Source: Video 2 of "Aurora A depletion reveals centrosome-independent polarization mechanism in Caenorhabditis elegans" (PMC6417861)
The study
The authors deplete AIR-1 by feeding worms double-stranded RNA (RNAi), film the one-cell embryos, and ask what the kinase does when the anterior-posterior axis is set up.

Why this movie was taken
It is the air-1(RNAi) embryo to be compared with an untreated control embryo (Video 1). Left panel: DIC (transmitted light). Right panel: merged fluorescence of the same embryo. Red is RFP::NMY-2, non-muscle myosin, marking the cortical acto-myosin network; polar bodies also appear red. Green is two proteins in the same colour: GFP::SAS-7, used to track the centrosomes (focal spots), and GFP::PAR-2, a polarity protein that can load onto the plasma membrane. Embryos were dissected out, mounted on an agarose pad and imaged at room temperature, one z-stack every 10 s; fluorescence is a maximum projection. The printed clock is min:s and runs from 00:00 to 12:30. No scale bar.

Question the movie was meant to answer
In an embryo depleted of AIR-1, how does cortical myosin behave, and where and when, if at all, does PAR-2 appear at the cell edge relative to the centrosomes?

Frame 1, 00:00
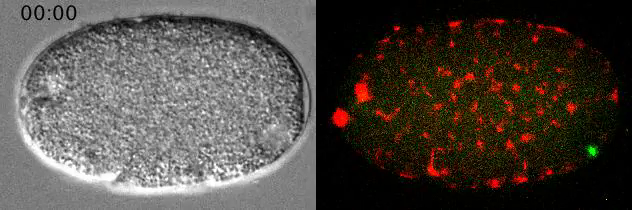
This is a one-cell worm embryo shortly before its head-tail axis is normally set. Beneath its membrane lies a contractile actin cortex driven by the myosin NMY-2. In wild-type zygotes, the sperm-derived centrosomes lie near one end and locally weaken cortical contractility. Myosin then flows away toward the future anterior, carrying the anterior PAR proteins with it, and PAR-2 loads onto the cleared posterior membrane. PAR-2 can also load by a flow-independent route, helped by microtubules. AIR-1 is a kinase that accumulates at centrosomes, so depleting it tests whether the centrosome can still direct where myosin clears and where PAR-2 settles.

At this moment the zygote appears unpolarised. NMY-2 is gathered into patches and short filaments along most of the cell's length, including near the centrosome, so no myosin-free zone is evident. Shallow surface indentations suggest the cortex is already contracting. The polar bodies mark the maternal end, where a small clear area is probably the oocyte pronucleus. SAS-7 labels a single focus close to the cortex at the opposite end, probably two unresolved centrosomes, beside a faint clearing that is likely the sperm pronucleus. PAR-2 forms no detectable membrane domain; the remaining signal is diffuse, as expected if it is still cytoplasmic.

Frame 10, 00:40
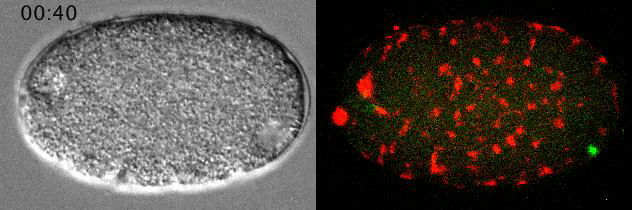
The cortex is contracting in local pulses, with no sustained flow in one direction. Some NMY-2 foci fade over 10-30 s while others brighten or form nearby, and neighbouring clusters shift only slightly. This fits cycles of actomyosin assembly and disassembly, probably driven by local RhoA activity. The persistent indentation along one side shows the surface is under tension. SAS-7 stays in one focus close to the cortex, yet myosin remains on the surrounding posterior surface; a patch at the pole weakens, but others persist or form nearby. A nearby centrosome has therefore not visibly cleared myosin, though 40 s is too short to exclude a delay.

Both pronuclei become easier to see, the sperm pronucleus as a rounder clearing, probably from growth or a focus change. Beside the polar bodies, a faint signal emerges from about 00:20, possibly early PAR-2 at the maternal pole. It remains tentative because it is barely above background; no PAR-2 domain is evident beside the centrosome.

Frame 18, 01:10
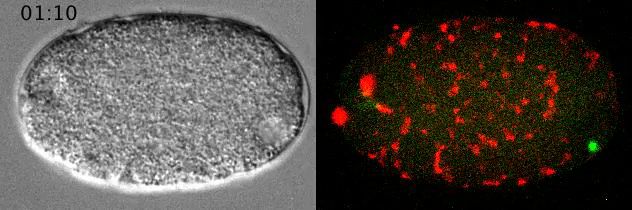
Cortical NMY-2 is still pulsing, but the posterior cortex now shows its first hint of larger-scale organisation. Several foci in the posterior half drift about 1 µm toward the anterior over 30 s, judging from a typical 50 µm zygote, while foci further forward stay nearly in place or fade. Between them and the posterior pole, short NMY-2 filaments appear by 00:50 and build into a broken transverse band by 01:10. Converging flow or local myosin recruitment could each produce such a band, and probably both contribute.

The surface between this band and the pole, on the centrosome's side, now holds fewer bright foci, and the faint myosin at the polar edge weakens. This tempers the earlier impression of no clearing. It may be only a pulse, however, because patches remain on both posterior flanks. SAS-7 stays in one cortical focus with no PAR-2 domain beside it, while the weak signal next to the polar bodies persists without clearly growing.

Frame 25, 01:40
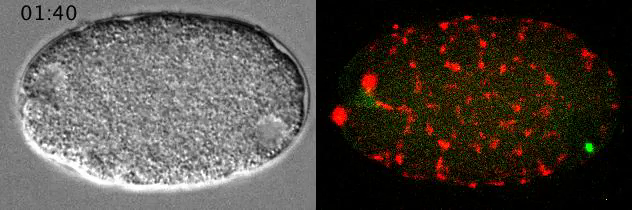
The transverse NMY-2 band now looks like a single contractile pulse rather than the start of sustained clearing. It stays strong at 01:20, breaks up at 01:30, and by 01:40 only fragments remain, a lifetime of roughly 50 s. Disassembly probably dominates, since the band moves less than 1 µm anteriorly as it fades. A few foci ahead of it creep anteriorly by a similar amount, while a cluster nearer midcell shifts slightly the other way, suggesting local convergence rather than a coherent posterior-to-anterior flow.

The posterior cortex remains contractile: NMY-2 patches persist on both flanks and faint foci still appear at the pole. On the flank across the pole from the centrosome, the cell surface pulls in beside one of these patches, as expected if myosin is tensing it locally.

SAS-7 remains one cortical focus without neighbouring PAR-2. The signal beside the polar bodies looks slightly broader, supporting early maternal-pole PAR-2 loading, but it is still too weak to be certain.

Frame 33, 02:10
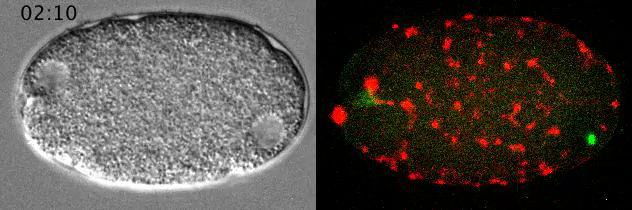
The zygote is still pulsing rather than clearing its posterior cortex. Near the maternal pole, NMY-2 condenses from a loose, bent filament into a bright focus with a fading tail, as expected if actomyosin gathers locally, though new recruitment may add to it. Further back, a short filamentous arc and a focus at the posterior pole stay almost in place, so sparse myosin between them does not amount to a directed anterior flow. The cell surface deepens its indentation on one posterior flank and, by 02:00, draws in a second notch on the opposite flank, both beside NMY-2 patches that are probably pulling there.

SAS-7 shifts roughly 1.5 µm toward the posterior pole, remaining near the cortex, and looks slightly elongated at 02:10, perhaps the centrosome pair starting to resolve. No PAR-2 gathers beside it. The patch beside the polar bodies persists and looks somewhat clearer, making maternal-pole PAR-2 loading more plausible. Both pronuclei are now sharper and rounder, consistent with growth.

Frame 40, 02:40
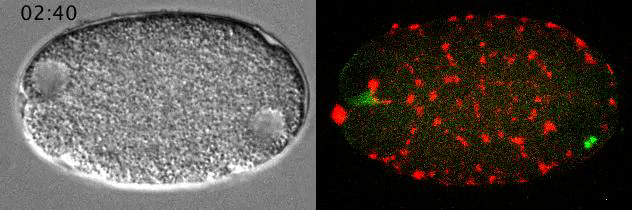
The centrosomes are now separating at the posterior cortex, but the cortex still shows no sustained response to them. SAS-7, elongated through 02:30, resolves into two foci about 1 µm apart at 02:40, confirming that the single spot was an unresolved pair. No PAR-2 collects at the nearby membrane.

NMY-2 keeps turning over locally: a branched cluster near midcell disperses by 02:30, while new patches and short filaments form further forward by 02:40. Other clusters shift less than 1 µm, and myosin remains at the pole and on both posterior flanks, so there is still no directed flow. The notch on the centrosome's flank looks shallower, probably because tension there has eased.

At the maternal pole, the PAR-2 patch becomes more distinct, and from about 02:20 a faint rim also lines roughly 4 µm of membrane beside the oocyte pronucleus, where myosin is sparse. PAR-2 is therefore probably starting to load there while the posterior still lacks a domain. The bright focus adjoining the patch stays in place but shrinks by nearly half over these 30 s, so it behaves more like dispersing cortical myosin than an intact polar body.

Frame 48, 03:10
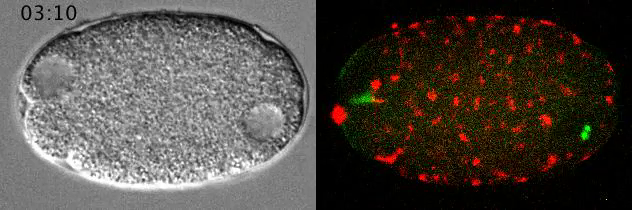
The centrosome pair is moving inward from the posterior flank while the cortex nearby keeps assembling myosin. The two SAS-7 foci shift about 2 µm toward the sperm pronucleus, rocking as a pair but staying about 1 µm apart, so separation has paused. Microtubule forces or cytoplasmic movement may be carrying them. The sperm pronucleus grows and shifts slightly inward, consistent with a physical link to the pair.

NMY-2 forms a new posterior patch at 02:50 that condenses by 03:00 and spreads by 03:10, again a pulse. A persistent focus closer to the centrosomes moves about 1 µm, mostly across the cell rather than anteriorly, and patches remain at the pole, so there is still no directed clearing. On one maternal-end flank, a loose arc gathers into a dense patch where the surface is indented, probably by local contraction.

The PAR-2 patch beside the polar body persists, and the rim on the membrane by the oocyte pronucleus strengthens and covers about 5 µm. Maternal loading is thus under way on one side of the pole, while no domain forms near the centrosomes. The bright focus at the patch's inner end keeps shrinking in place, as expected of myosin that is disassembling.

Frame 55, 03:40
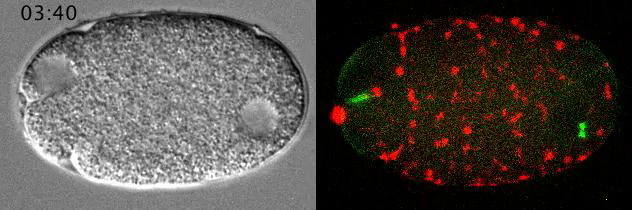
The cortical reorganisation now centres on the maternal end rather than near the centrosomes. A short NMY-2 filament forms there by 03:20, and by 03:40 foci extend from it into a broken transverse array across the cell, roughly level with surface indentations on both flanks. This is probably a shallow contractile constriction. The maternal cap in front of it has few foci. There the PAR-2 rim on the oocyte pronucleus's side brightens and lengthens to about 7 µm, and a barely detectable one appears across the pole. PAR-2 may thus be loading where myosin is sparse, although no sustained flow away from the maternal pole is evident. The stronger PAR-2 wedge narrows into a streak beside an inward cleft, so some of it may sit on folded membrane.

Midcell foci now move together about 1.4 µm across the cell, away from the flank where the centrosomes began, with almost no axial movement. The cortex is probably rolling around the long axis. Posterior NMY-2 still pulses: a large patch near the centrosomes fades between 03:30 and 03:40 as myosin strengthens at the pole. The SAS-7 foci spread to about 2 µm at 03:20 and then reapproach in projection, perhaps by rotating in depth. No PAR-2 domain forms beside them.

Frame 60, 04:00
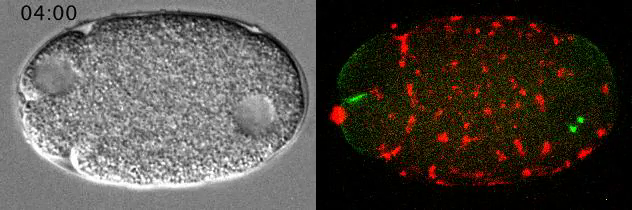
PAR-2 now appears to be loading weakly at both ends of the zygote. The rim along the maternal cap becomes clearer, and a second faint rim emerges by 03:50 on the posterior flank across from the centrosomes, strengthening by 04:00. The posterior rim therefore follows the first maternal one by more than a minute. Its nearest clear stretch lies about 11 µm from the centrosomes and its brightest about 13 µm, so centrosome proximity alone does not explain its position. Both rims occupy membrane with little NMY-2, where weak local contractility or membrane curvature may favour loading; microtubule help remains possible.

The maternal NMY-2 array hardly moves along the long axis, so no strong cortical flow explains that cap, while midcell foci roll about 1 µm further across the cell. Near the centrosomes, patches and a short filament condense while myosin persists at the pole, so the cortex there is still contractile.

The SAS-7 foci separate again to about 2 µm and move inward by over 1 µm with the growing sperm pronucleus, supporting a physical link. The focus beside the PAR-2 streak fades and spreads, consistent with myosin disassembling on folded membrane.

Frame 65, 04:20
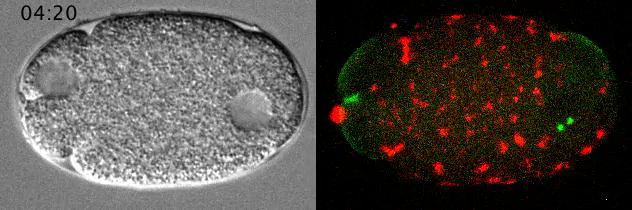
The zygote is strengthening two PAR-2 domains at opposite ends, with no single polarity axis imposed by the centrosomes. PAR-2 outlines the maternal cap more clearly, and its posterior rim brightens and lengthens across the pole from the centrosomes. That posterior cap is also losing NMY-2: an inner focus disappears and the polar focus weakens, while myosin builds up at the rim's forward edge beside a surface notch. Myosin persists on the centrosome's flank, where PAR-2 remains undetectable.

The maternal NMY-2 array breaks up in its middle but keeps strong patches on both flanks, where the surface folds in and the PAR-2 cap ends. These patches probably hold local constrictions at the cap's edge. Midcell foci condense or fade while travelling together about 1 µm across the cell, with little axial movement, so rolling continues rather than a directed anterior flow.

The SAS-7 foci move about 2 µm inward, faster than before and still about 2 µm apart. They now overlap the sperm pronucleus's edge, so posterior PAR-2 strengthens even as the centrosomes leave the cortex.

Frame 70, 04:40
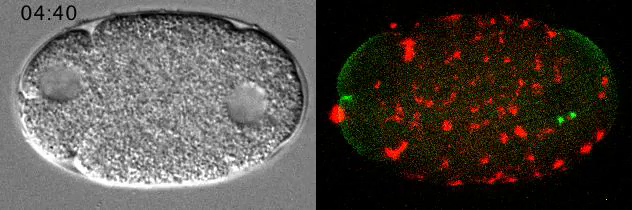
The zygote keeps loading PAR-2 at both ends while its cortex goes on rolling. Both rims strengthen, and the posterior one reaches slightly further forward as the NMY-2 patch at its front edge compacts and shifts nearly 1 µm away from the pole, beside a deepening notch. This fits local contraction opening membrane for PAR-2. Two NMY-2 foci strengthen at the posterior pole, however, so last note's clearing there was partly a pulse, and myosin persists on the centrosome's flank without visible PAR-2.

Several maternal-half foci drift about 0.5-1 µm away from the maternal pole, a hint of flow from that cap. Midcell foci move together another 1 µm or so across the cell, in the same direction as before, supporting rotation of the cortex around the long axis.

The SAS-7 pair also shifts about 1 µm crosswise, still overlapping the sperm pronucleus. The oocyte pronucleus starts inward, and the PAR-2 streak shortens as its cleft shrinks, supporting folded membrane.

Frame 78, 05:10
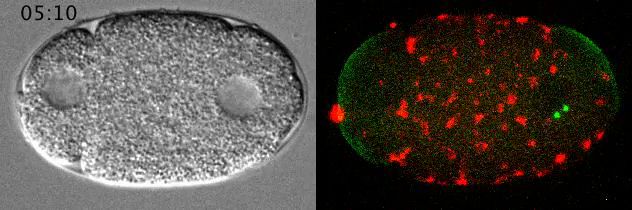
The zygote is enlarging both PAR-2 caps. The maternal rim strengthens and extends along the flank where the fold shifts about 1.5 µm away from the pole. Nearby foci drift up to 1 µm the same way, so weak flow may now help local loading. The posterior cap advances about 1 µm behind its NMY-2 patch and notch, while its other edge spreads about 3 µm and reaches the posterior pole as the two polar foci dim. The centrosome-side flank keeps strong myosin and no visible PAR-2.

Midcell NMY-2 foci travel about 1-1.5 µm crosswise but barely along the long axis, supporting cortical rolling. Some shrink or fade on the way, so turnover continues.

The SAS-7 pair and sperm pronucleus both move inward by about 1 µm and crosswise, as expected if linked, although rotating cytoplasm may also carry them. The oocyte pronucleus creeps inward and slightly the opposite way crosswise. The PAR-2 streak shrinks to a spot at the membrane by 04:50 and is gone by 05:00 as its cleft smooths out, further supporting folded membrane.

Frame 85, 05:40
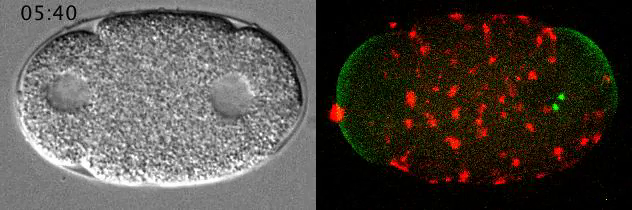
The zygote is now strengthening its two PAR-2 caps more than enlarging them. PAR-2 brightens along the maternal membrane and on the posterior side opposite the centrosomes, but the posterior cap's front edge and notch barely advance, so local recruitment probably outweighs further clearing. NMY-2 dims near the posterior pole, while patches and no visible PAR-2 persist on the centrosome-side flank.

Flow away from the maternal cap is now better supported. Several foci in the maternal half and midcell travel about 0.7-1.3 µm toward the posterior and nearly 2 µm crosswise, combining axial flow with rolling. The maternal folds shift up to 1 µm the same way. Several foci compact as they move, consistent with contraction or recruitment.

Both pronuclei creep inward by about 1 µm. The SAS-7 pair instead moves 1.5-2 µm mainly crosswise and changes orientation, perhaps pivoting over the sperm pronucleus. Posterior PAR-2 therefore does not simply track the centrosomes.

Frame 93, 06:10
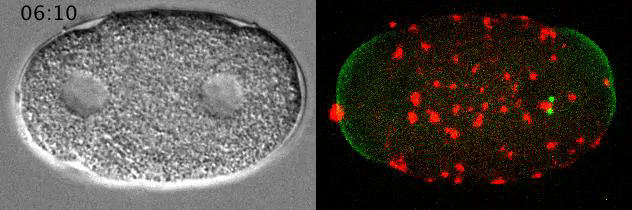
The zygote is now bringing its pronuclei together while its posterior PAR-2 cap crosses the pole. The oocyte pronucleus barely moves until 05:50, then travels about 3 µm inward by 06:10. Its acceleration suggests active transport, probably by dynein along remaining microtubules, though cytoplasmic flow may contribute. The sperm pronucleus moves inward by about 1.5 µm and the SAS-7 pair keeps pace at its edge, further supporting a link.

The cortex now seems to flow weakly away from both caps. Maternal-half NMY-2 foci drift about 0.3-0.6 µm toward midcell, while several posterior foci drift 0.5-1.2 µm the opposite way, and much of midcell still rolls crosswise. Such convergence could maintain two clearings. Yet myosin strengthens into foci on either side of the centrosomes in projection, and the polar focus returns, so clearing there remains incomplete.

PAR-2 doubles at the posterior pole and spreads about 3 µm round it, ending against NMY-2 patches on the flank where the centrosomes began. Their own position no longer explains this, since they have moved inward. The front edges of both caps hold still. The surface folds look shallower, perhaps because tension is easing, although a focus change could exaggerate this.

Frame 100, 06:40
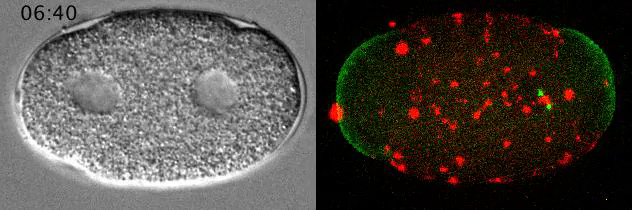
The cortex is now losing condensed NMY-2 faster than it replaces it. Several midcell clusters break up or fade nearly in place, as do the patches at the front edges of both PAR-2 caps and foci along the centrosome-side flank, although a few compact foci brighten. Disassembly probably dominates as contractility eases. The remaining midcell foci drift only about 0.5-1 µm, mostly crosswise, so rolling has slowed and the convergence suggested last time does not continue clearly.

PAR-2 nevertheless stays bright at the posterior and strengthens along the maternal rim, suggesting that membrane binding can build both caps without strong flow. Their front edges stay nearly fixed, but the posterior cap creeps about 1 µm further past the pole as the myosin facing it thins. Most of the centrosome-side flank still shows no PAR-2.

The oocyte pronucleus continues inward by about 2 µm, slower than its recent burst, while the sperm pronucleus advances about 1 µm, mainly after 06:20. The leading SAS-7 focus moves about 2 µm inward and the other much less, widening the pair to nearly 3 µm and tilting it. Pulling by microtubule motors along the nuclear surface could separate them.

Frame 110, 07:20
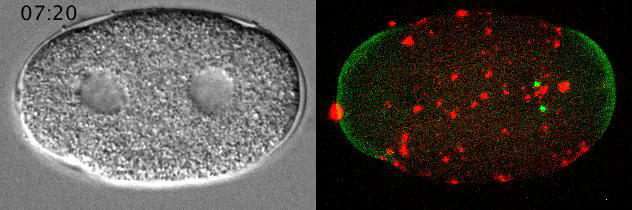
The zygote is moving its centrosomes apart around the sperm pronucleus while both PAR-2 caps slowly enlarge. The SAS-7 pair widens steadily from about 3 to 4.5 µm and turns more crosswise, consistent with motors at the nuclear envelope pulling on astral microtubules, although cortical pulling or flow could add. The oocyte pronucleus advances only about 1 µm and the sperm pronucleus less, so their approach slows.

Midcell NMY-2 foci travel about 1-2 µm in the same crosswise direction with little axial movement, and many shrink on the way. Cortical rolling therefore continues while myosin turns over. Myosin also rebuilds locally, elongating into a patch at one edge of the maternal cap and strengthening on the centrosome-side flank, so last note's decline was not uniform.

PAR-2 brightens along the maternal rim and reaches slightly further along its flanks, where on one side the neighbouring NMY-2 patch shifts about 1 µm away from the pole. The posterior cap extends another 1 µm or so past the pole, on the flank where the centrosomes began. The polar myosin focus within that cap fades almost completely, leaving the membrane clearer.

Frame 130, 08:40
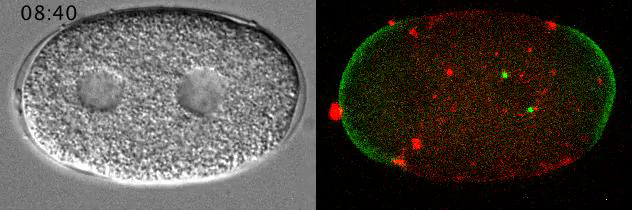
The zygote is leaving its pulsatile phase: most midcell and posterior NMY-2 clusters shrink away nearly in place, a few small puncta remain, and a faint haze of myosin persists between the caps. The longest-lived midcell focus barely shifts after 07:40, so cortical rolling has stopped. This resembles the normal cell-cycle transition from polarity establishment to maintenance, probably with falling RhoA activity. Both PAR-2 caps nevertheless keep growing: PAR-2 brightens by about a third at the posterior pole, and the maternal cap reaches nearly 3 µm further on the oocyte pronucleus's original side. Membrane binding can thus enlarge them without vigorous contraction or nearby centrosomes. On the other maternal flank, an NMY-2 patch moves about 2 µm away from the pole and PAR-2 follows slightly, suggesting residual local flow.

The SAS-7 pair widens to about 7 µm by 08:00, then slows. That is nearly the sperm pronucleus's width, and the foci now flank it, probably positioned by dynein on the nuclear envelope. The sperm pronucleus advances about 2 µm, mainly after 08:00, while the oocyte pronucleus stalls.

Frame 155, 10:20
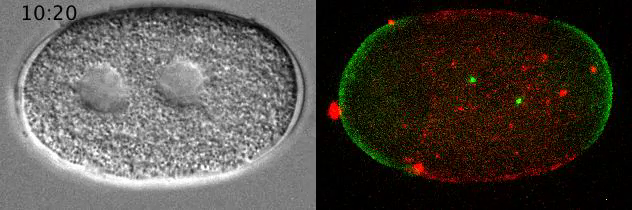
The centrosomes are turning toward the zygote's long axis around the sperm pronucleus. The SAS-7 line rotates by roughly 30°, mostly before 09:30, and widens from about 7 to 9 µm. One focus now leads toward the oocyte pronucleus while the other trails at the opposite side. Dynein on the nuclear envelope and astral microtubules are probably responsible. The sperm pronucleus waits until about 09:10, then travels 2-3 µm inward by about 09:50 and slows. The oocyte pronucleus only wavers, so the pair remains unjoined, with a gap of nearly 6 µm. AIR-1 loss may have left too few microtubules for efficient capture; in other work, its depletion impairs microtubule assembly at centrosomes [PMC7848089].

Both PAR-2 caps hold, despite the centrosomes being far from either. NMY-2 persists as a faint band between them, consistent with mutual exclusion, while a few posterior puncta come and go. At one edge of the maternal cap, one patch fragments, whereas its neighbour compacts and shifts about 3 µm away from the pole. PAR-2 extends slightly behind it, strengthening the case for residual local flow.

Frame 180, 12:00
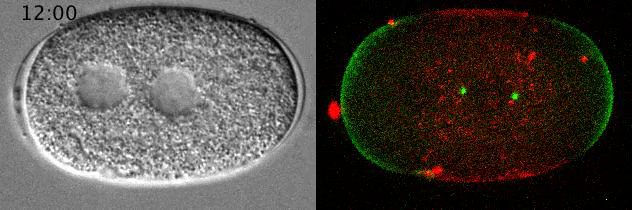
The zygote has turned its centrosome pair almost onto the long axis: the SAS-7 foci rotate by about 20° by 11:20, then wobble slightly while staying about 9 µm apart. They still flank the sperm pronucleus, so nuclear and centrosome positioning continues, probably through dynein and microtubules. That pronucleus moves about 1 µm inward, mostly by 10:50, and shifts crosswise until about 11:40. The oocyte pronucleus hardly moves, leaving a 4-5 µm gap spanned partly by the leading centrosome.

Both PAR-2 caps persist, and NMY-2 now forms a clearer central zone, with fine puncta at midcell and a stronger rim between the caps by 12:00. Foci from both ends approach it: the patch at the maternal cap's edge travels about 3 µm away from its pole, with PAR-2 trailing, while two posterior foci move about 2 µm inward and a third disappears. This suggests weak convergent flow as well as local turnover. In wild-type maintenance phase, myosin would instead occupy an anterior cap opposite a single PAR-2 domain.

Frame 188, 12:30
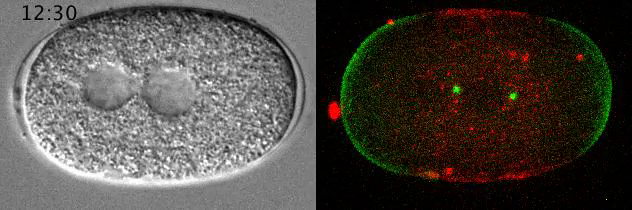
The zygote is finally bringing its pronuclei together. They hold position until 12:10, then each moves about 1 µm toward the other, narrowing the gap from roughly 4 µm to about 1 µm. The leading SAS-7 focus moves slightly more than 1 µm to sit between them while its partner barely shifts, stretching the pair to about 10 µm. Its astral microtubules have probably captured the oocyte pronucleus, letting dynein draw the two together, so capture is delayed rather than abolished. They meet slightly toward the maternal end of midcell, whereas wild-type pronuclei usually meet in the posterior half.

NMY-2 foci still converge: the maternal-edge patch moves about 2 µm away from its pole, leaving a weaker remnant that overlaps PAR-2, and posterior foci move about 1 µm inward. Both PAR-2 caps persist around a myosin-rich centre. In this AIR-1-depleted embryo, PAR-2 therefore forms two opposed domains without visible centrosome-directed clearing, and the posterior one first appears away from the centrosomes.

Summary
Normally the centrosomes weaken nearby contractility, so NMY-2 flows anteriorly and PAR-2 loads on the cleared posterior membrane. In this AIR-1-depleted zygote, NMY-2 pulses locally from 00:00 to about 04:00, including near the centrosomes, without sustained clearing there. A PAR-2 signal beside the polar body (from 00:20) partly reflects folded membrane, but a maternal rim emerges by about 02:40 on one side of the pole, and a posterior rim by 03:50. The posterior cap crosses its pole by 06:10, and both caps keep strengthening to about 10:00 while slow flows converge on midcell. Myosin clusters dwindle by 08:40, yet both caps persist around a myosin-richer centre to 12:30, suggesting that membrane binding and mutual exclusion with anterior PARs, unlabelled here, maintain them.

The SAS-7 focus resolves into two centrosomes at 02:40. They leave the cortex with the sperm pronucleus, separate around it to flank it by 08:40, and rotate toward the long axis by 11:20. The pronuclei nearly meet at 12:30, slightly toward the maternal end.

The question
Myosin pulses and turns over without clearing beside the centrosomes (00:00, 02:40). Axial drift is slow, mostly below 1.5 µm/min, and converges from both ends; in the control (Video 1), flow runs one way and myosin leaves the posterior fifth by about 02:00 on its own clock. PAR-2 forms two caps, maternal by 02:40 and posterior by 03:50, both clear at 04:40 and lasting to 12:30. The posterior cap starts across the pole, about 11-13 µm from the centrosomes, and strengthens as they move inward (04:40, 06:40). By 12:30 it has spread some 8 µm past the pole, toward the flank where they began. The control forms only a posterior cap.

The movie answers the descriptive question clearly for this embryo, with onset limited by faint early signal. It answers only partly what AIR-1 does: one embryo cannot show frequency, and the mechanism of loading is untested. Other work reports posterior PARs at both ends, with flows from both poles, in most AIR-1-depleted embryos [PMC9799973].

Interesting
1. Both caps end at surface folds with strong NMY-2 patches (04:40). Local constrictions may bound PAR-2, or high curvature at the poles may favour its loading. The association is clear, but cause is uncertain. Depleting NMY-2, or reshaping embryos in microchambers, would separate these ideas.

2. Midcell NMY-2 foci travel crosswise together at about 2-4 µm/min from about 03:10 to 07:20. Cortical rolling, perhaps from chiral actomyosin torque, could explain this without a single polarity axis. In wild type, such torque drives the two halves to counter-rotate [PMC4269833], whereas here foci throughout the cell drift the same way. I am fairly sure of the motion, not of its cause. Fast cortical imaging with formin CYK-1 or RhoA activity reduced would test it.

3. The pronuclei hold about 4 µm apart from 10:50 to 12:10, then close by 12:30, slightly toward the maternal end. Weak astral microtubules may delay capture. The pause is clear; its cause is a guess. Labelled tubulin and EB protein, compared with controls and with mild dynein depletion, would test it.

